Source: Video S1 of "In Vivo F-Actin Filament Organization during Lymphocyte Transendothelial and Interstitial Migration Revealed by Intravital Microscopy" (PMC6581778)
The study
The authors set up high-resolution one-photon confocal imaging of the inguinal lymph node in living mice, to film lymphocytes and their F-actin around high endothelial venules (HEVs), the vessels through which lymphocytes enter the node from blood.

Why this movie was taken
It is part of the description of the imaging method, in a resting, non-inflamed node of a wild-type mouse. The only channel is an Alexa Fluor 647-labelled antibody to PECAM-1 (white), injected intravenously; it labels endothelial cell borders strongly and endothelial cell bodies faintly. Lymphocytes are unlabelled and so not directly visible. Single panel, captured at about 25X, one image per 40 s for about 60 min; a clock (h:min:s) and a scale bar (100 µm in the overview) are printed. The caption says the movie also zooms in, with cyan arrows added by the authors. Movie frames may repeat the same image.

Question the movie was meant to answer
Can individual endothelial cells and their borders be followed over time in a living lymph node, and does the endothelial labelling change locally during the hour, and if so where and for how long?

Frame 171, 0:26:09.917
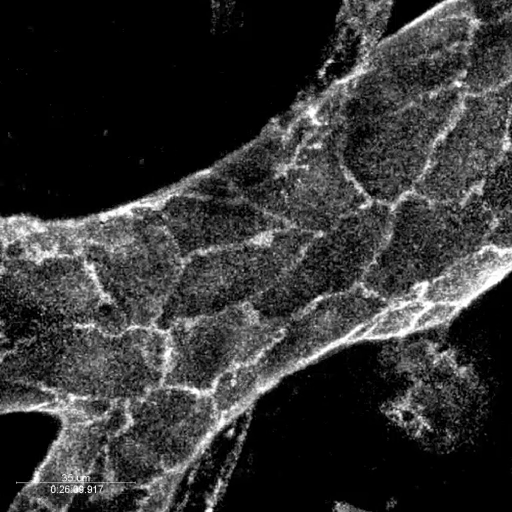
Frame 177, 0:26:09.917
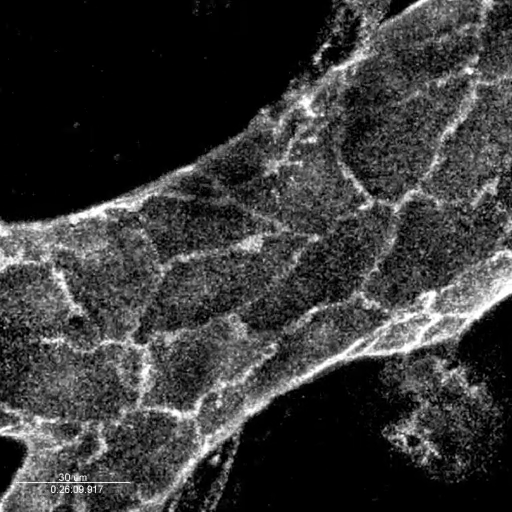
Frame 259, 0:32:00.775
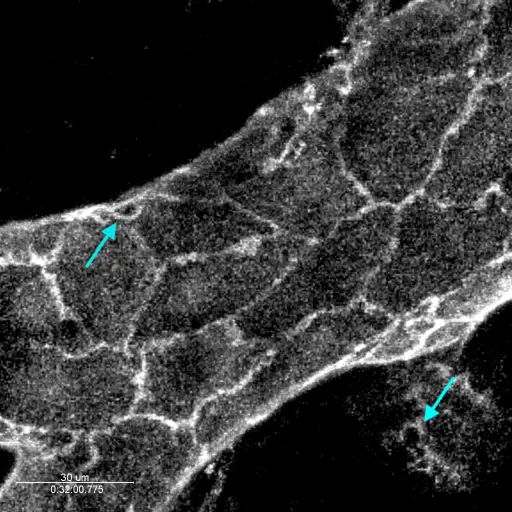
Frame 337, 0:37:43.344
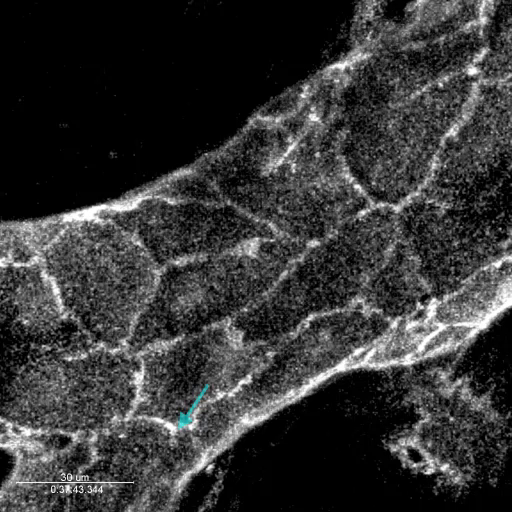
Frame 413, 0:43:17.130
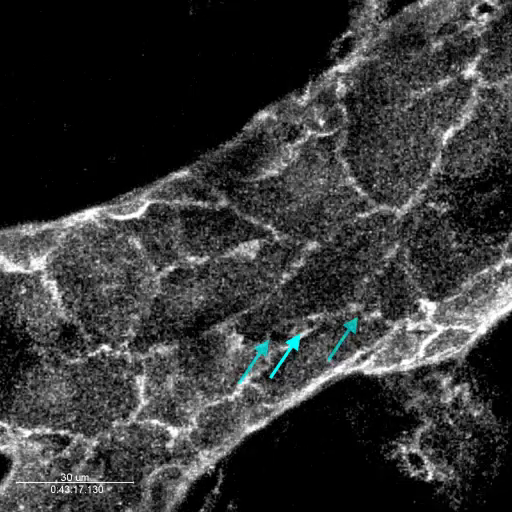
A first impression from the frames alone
Endothelial junctions form PECAM-1-rimmed pores that reseal within about 1-3 minutes and often leave a bright clump. Seen: a loop at the upper wall appears near 31:34, becomes a dark-centred ring, condenses to a bright clump by about 34:20 and then to a smooth border. A branch-neck hole (about 38:40-40:13) and a lens-shaped gap in the lower trunk (about 41:27-43) follow a similar course. The largest holes look nearly as dark as the tissue outside the vessel, much darker than the faintly labelled cell bodies, while neighbouring borders stay in place. Known: leukocytes commonly cross endothelium through short-lived junctional gaps. Inference: these are probably lymphocyte passages, followed by gathering of junctional membrane at closure. The wall would then be opening many times an hour in a resting node without losing its cell arrangement.

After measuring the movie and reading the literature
Lymphocyte exit pores in lymph-node vessels, already reported
In a resting mouse lymph node, small holes open at borders between vessel-lining cells and close within about three minutes, and the authors already showed with labelled cells that such holes are where lymphocytes leave the blood; a bright spot followed two of the four closings measured.

Video S1 cannot show what fills its holes: it has no lymphocyte channel, and the raw stacks were not available. What it shows is that the holes are real. Each image is held for about nine frames, giving one exposure per 39.5 s. All three named sites opened, and the upper wall opened twice, making four events. At the first, a slit becomes a loop, a dark ring at 32:35, a clump at 33:54 and a smooth border at 34:34. The neck is dark for two images, the long lower junction for three and the second upper-wall pore for two. Three of the four fall to 1-3 grey levels, close to tissue outside the vessel; the first ring reaches only 9, and a dim control junction once dipped to 8. Neighbouring borders stay.

The bright clump is less regular than claimed. Compared with 2,916 rises elsewhere on the vessel, brightening after closure exceeds chance at the first upper-wall closing (0.8%) and the neck (0%), not at the long junction (5.8%), and is absent at the second upper-wall closing. Two of four is not 'often'.

Lymphocyte crossing is well supported from movies with labelled cells. In Video S3 PECAM-1 at the pore falls from 237 to 0-1 while a green cell lies over it, then returns. Video S4 does the same through a cell body, and Video S5 shows the Video S3 event's cell wedged in its hole. These are two independent events, one of them junctional. Few neutrophils are present in Figure S1. For the clump, membrane gathering is only a possibility: in Video S4 brightening begins while the hole is still open, and edge-on junction could look the same.

This is what the authors used the movie to show. The text describes pores near junctions, consistent with transmigrating unlabelled lymphocytes, citing Video S1; Figure 2B prints the long-junction pore and Figure 2C plots 30 events at about 3 µm and 2.8 min. Figures 3 and 4A add the cells. Independent imaging gives crossing times of 1.5 min for T and 3.0 min for B cells, and hot spots.

Left over are an irregular clump and one site reused about 8 min later. A recycling membrane compartment is a known candidate for the clump, and hot spots cover the reuse. These few events do not make a finding.

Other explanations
1. Borders leaving the imaged depth, or motion (about 3%). Against: Z-projections (Figure 2 legend), rimmed local holes, steady neighbours. Raw stacks unavailable.
2. Single holes transcellular rather than junctional (10-15% for a given hole; the neck hole lies just below a bowed border). The paper finds about 10% transcellular crossing.
3. Shadow or antibody exclusion by an adherent cell without a breach (about 2%). Against: near-background darkness and Video S5.
4. A leukocyte other than a lymphocyte (about 3%). Against: Figure S1C,D.
5. For the clump: edge-on or overlapping junction in projection (about 40%), or ordinary fluctuation (the likely reading for the lens, 5.8% of null; unlikely for the neck).

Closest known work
Nearest: PMC6581778 (source; text passages and Figures 2, 3, 4, S1 opened): same movie, same pores, same explanation. Left over: only the unnamed clump (2 of 4) and one reuse of a site.
PMC9715433 (passages opened): labelled T and B cells cross HEV endothelium in 1.5 ± 0.9 and 3.0 ± 2.2 min and use hot spots; it cites earlier 'exit ramps'. Similar duration and reuse; it tracks cells rather than junction pores.
PMC5031128 (review, passages opened): opening and sealing of gaps; PECAM-1-linked lateral border recycling compartment as a possible membrane reservoir. A candidate source for a clump, not a report of one in HEVs.
PMC4737874 (abstract in search only, not opened): F-actin-rich contractile pores around crossing leukocytes; actin, not PECAM-1.

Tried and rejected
Loose hole detector: noise. First upper-wall box caught black tissue outside the vessel; tightened. My first reading that the clump was clear at two of three sites was narrowed after a null test and a fourth event: 2 of 4. Counting three movies as three repeats was rejected: two independent events. 'Many times an hour' was not turned into a rate: only 4 events were measured, the authors chose the zoomed region, and the automatic detector misses pores.

